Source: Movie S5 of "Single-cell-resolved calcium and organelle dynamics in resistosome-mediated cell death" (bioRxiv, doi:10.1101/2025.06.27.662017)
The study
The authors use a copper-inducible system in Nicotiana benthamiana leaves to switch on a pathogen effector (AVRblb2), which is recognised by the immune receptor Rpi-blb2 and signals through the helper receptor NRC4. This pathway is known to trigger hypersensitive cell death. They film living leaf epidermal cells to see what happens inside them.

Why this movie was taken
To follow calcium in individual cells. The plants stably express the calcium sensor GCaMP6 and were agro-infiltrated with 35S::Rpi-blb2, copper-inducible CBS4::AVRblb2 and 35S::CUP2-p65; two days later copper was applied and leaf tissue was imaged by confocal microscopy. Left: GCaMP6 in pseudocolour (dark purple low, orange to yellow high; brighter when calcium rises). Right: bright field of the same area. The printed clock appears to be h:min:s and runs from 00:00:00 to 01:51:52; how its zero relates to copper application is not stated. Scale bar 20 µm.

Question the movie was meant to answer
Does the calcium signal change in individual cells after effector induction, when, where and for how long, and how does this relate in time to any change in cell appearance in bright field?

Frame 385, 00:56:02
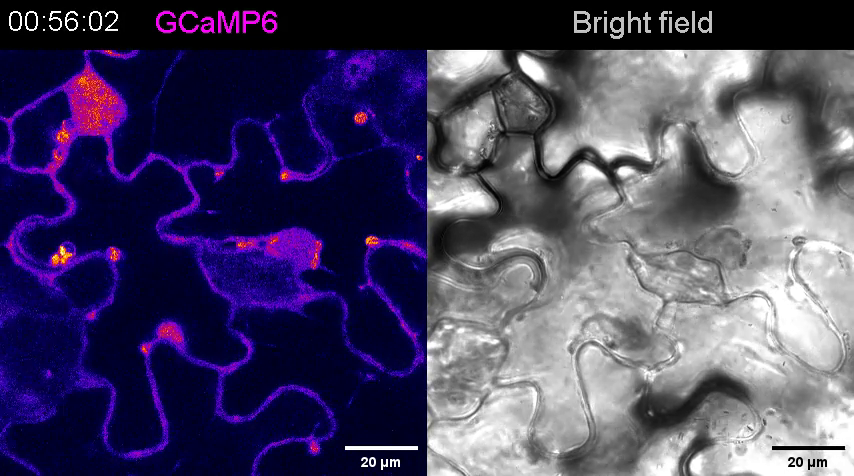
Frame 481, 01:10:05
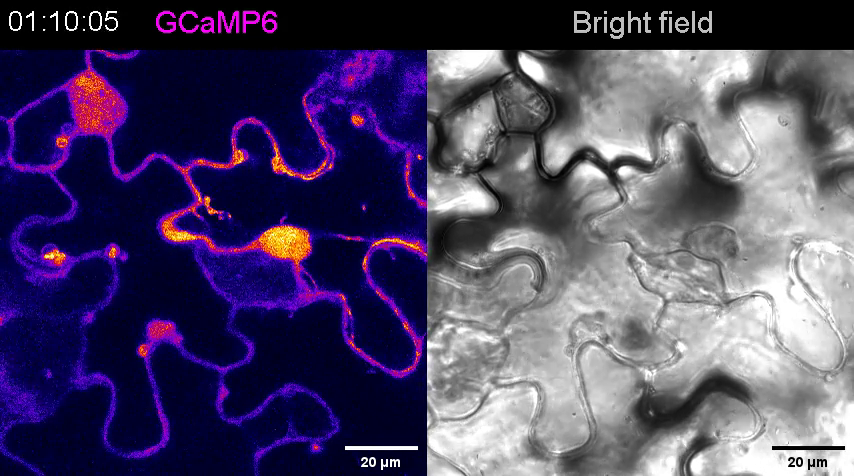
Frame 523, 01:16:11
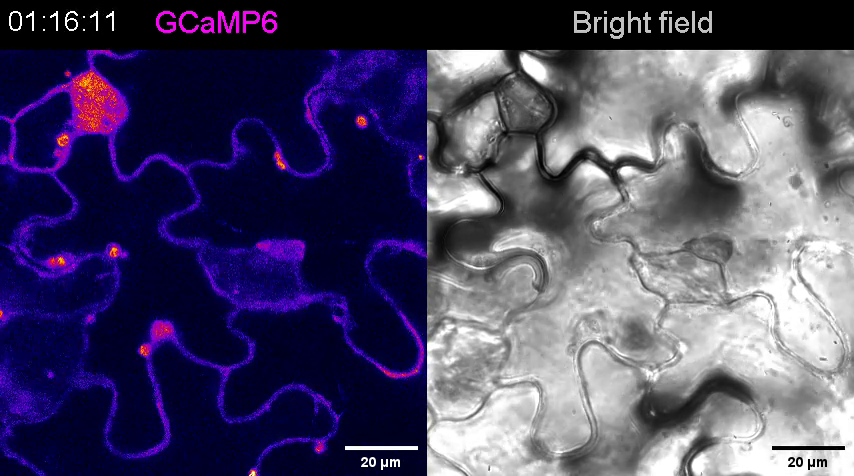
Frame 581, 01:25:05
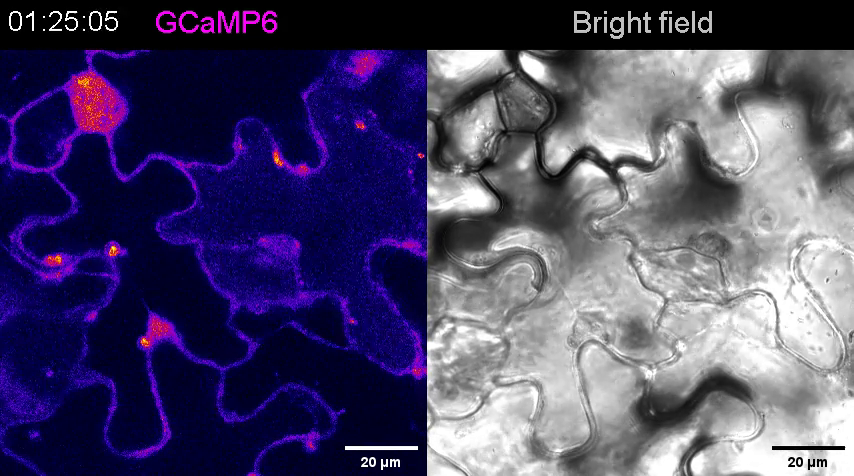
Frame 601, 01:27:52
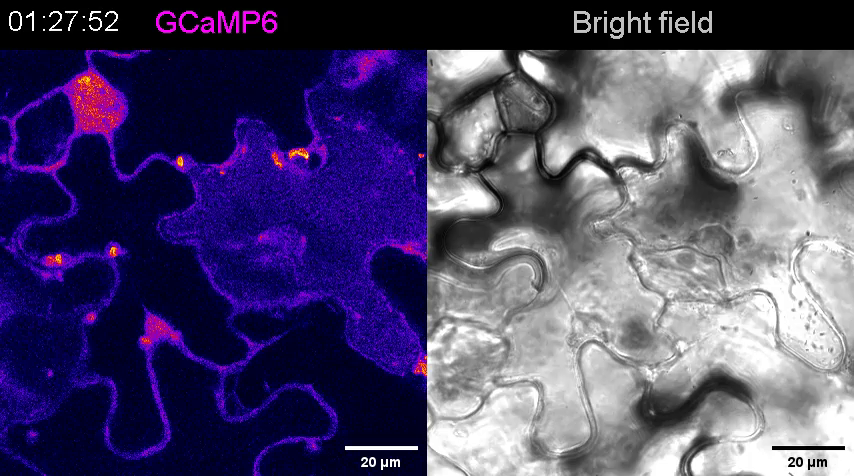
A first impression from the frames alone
Delayed, selective calcium transient in surviving neighbours as the dying cell goes dark. Frames: at 1:13:24 the responder's nucleus and left lobe are dim, yet upper borders and almost the whole right-lobe border are bright, including an upper wall the responder does not touch. The right border fades last, still bright toward the lobe tip at 1:16:31. The left neighbour and central cell do not follow. Known: wounding or killing cells can trigger calcium waves in neighbours. Inference: the dying cell sends out a chemical, hydraulic or plasmodesmal signal that only some neighbours decode, and those cells survive. The timing places the signal at calcium collapse, not at vacuole rupture.

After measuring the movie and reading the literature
Neighbours flash calcium before a dying cell ruptures
In one filmed event, three of the five cells examined around a leaf cell starting immune cell death show their own brief calcium rise about one to three minutes after its calcium peak and roughly ten minutes before it visibly ruptures, but whether the dying cell causes this is untested.

The limits come first. This is one event in one movie. No repeat was shown (S6 is inconclusive), there is no calcium control without cell death, and nothing marks which neighbours express the effector. Cause and mechanism are untested.

What is seen is clear. When an NRC4-activated epidermal cell fires its calcium surge in Movie S5, three of the five adjoining cells examined show their own transient: upper, right and lower, but not left or small central. The difficulty is ownership, since a bright border could be left-over cytoplasm of the dying cell. When that cell ruptures, its haze fills its outline and shows which borders it owns. Cross-wall profiles show the signal first on the responder's side, then on the neighbour's side. With the responder dark (73 to 76 min), all eight segments facing the three cells, which are repeated measures, average 1.6 to 2.8 times baseline on the neighbour edge, above every null-period value; left, central and far walls do not. A wall that the responder does not touch rises only on its upper side. Drift is below one pixel.

Some measurements pull the other way. Responder-side edges also slightly exceed null in five of eight segments, probably blur. Another upper-left wall is silent. The lower neighbour responds only locally. At rupture three of eight neighbour edges exceed null, more weakly, so rupture is not silent.

The responder peaks at 70.0 min. Neighbours half-rise mostly at 70.8 to 72.8 and recover by about 76. They start at or just after its peak, not once it is dark, so the timing does not single out calcium collapse. Gross haze appears at 82.3 to 83.8 min. Earlier plasma-membrane leakage was not monitored; the paper's model places it later than the neighbours' onset. The three neighbours are uncollapsed at the end.

The best explanation is a bystander signal from the activated cell, an inference from order and adjacency. The main rival is that the neighbours have their own sublethal effector response; three cells within about three minutes after 70 quiet minutes argues against coincidence but does not exclude it.

The figures opened (3, S4, S5, S15) and text read follow only the responder. Calcium waves around one ablated root cell are known, and diffusing amino acids can carry such waves. What is left as new is the setting, resistosome activation in a leaf, and the timing before visible rupture. Mosaic sensors, marked effector-expressing cells, a leakage dye and channel or plasmodesmal block would test it.

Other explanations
1) Neighbours mount their own weaker, sublethal Rpi-blb2/NRC4 response by coincidence or shared induction (about 18%). For: agroinfiltrated leaf, onset 30-60 min varying between cells. Against: three cells within about 3 min; none collapses in the next 37 min. Not testable here.
2) Residual or slowly clearing responder cytoplasm (about 3%). Against: side shift, T1, signal outside the haze-filled outline. For: responder-side edges slightly above null in 5 of 8.
3) Thicker neighbour cytoplasm, streaming or turgor bulging; GCaMP here is single-wavelength (about 6%). For: one thick pocket at U1. Against: rises on walls of different orientation, with recovery.
4) Drift, focus or display (about 3%). Against: drift under 1 px; left, central and far walls unchanged.
Selectivity may reflect expression, contact geometry or sensor level; 'decoding' is untested.

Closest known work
Nearest, opened in passages: PMC12187931. Laser ablation of one Arabidopsis root cell, or nematode damage, gives local calcium waves in neighbours, shaped by GLR3.3/3.6, MSL10 and MCA1/2. Same: neighbours of one damaged cell respond. New here: the trigger cell is resistosome-activated in a leaf, not cut, and neighbours respond before its visible rupture.
PMC9586480 (opened in passages): wound-released amino acids diffuse in the apoplast and activate GLR3.3; living cells can release them too. Same: possible messenger. Differs: wound, touch, salt; tissue scale.
PMC12415192 (opened in passages): GLR2.9 channels contribute to NRG1-dependent calcium in N. benthamiana; leaf-area GCaMP3, no bystander analysis in the passages found.
PMC13172538 (abstract only): salicylic acid response spreads from powdery-mildew-infected pavement cells to neighbours; hormone, not calcium.

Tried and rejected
Whole-wall averages could not assign the signal to a cell. Unmixing is unstable on the left walls and its folds are unreliable; only timing is used. Frame-to-frame motion did not separate dead from live cells, so it is not used as viability. One haze box (A) crossed threshold at 66.8 min because its baseline SD was only 0.03; it returned to baseline and is excluded from onset. My earlier statement that rupture evokes no comparable response is narrowed: 3 of 8 edges exceed null. The bright polygonal cell rises 1.14x at 75 min, not interpreted. S6 wall lines were partly off-centre and are counted neither way. Searches found no resistosome-triggered bystander calcium transient.

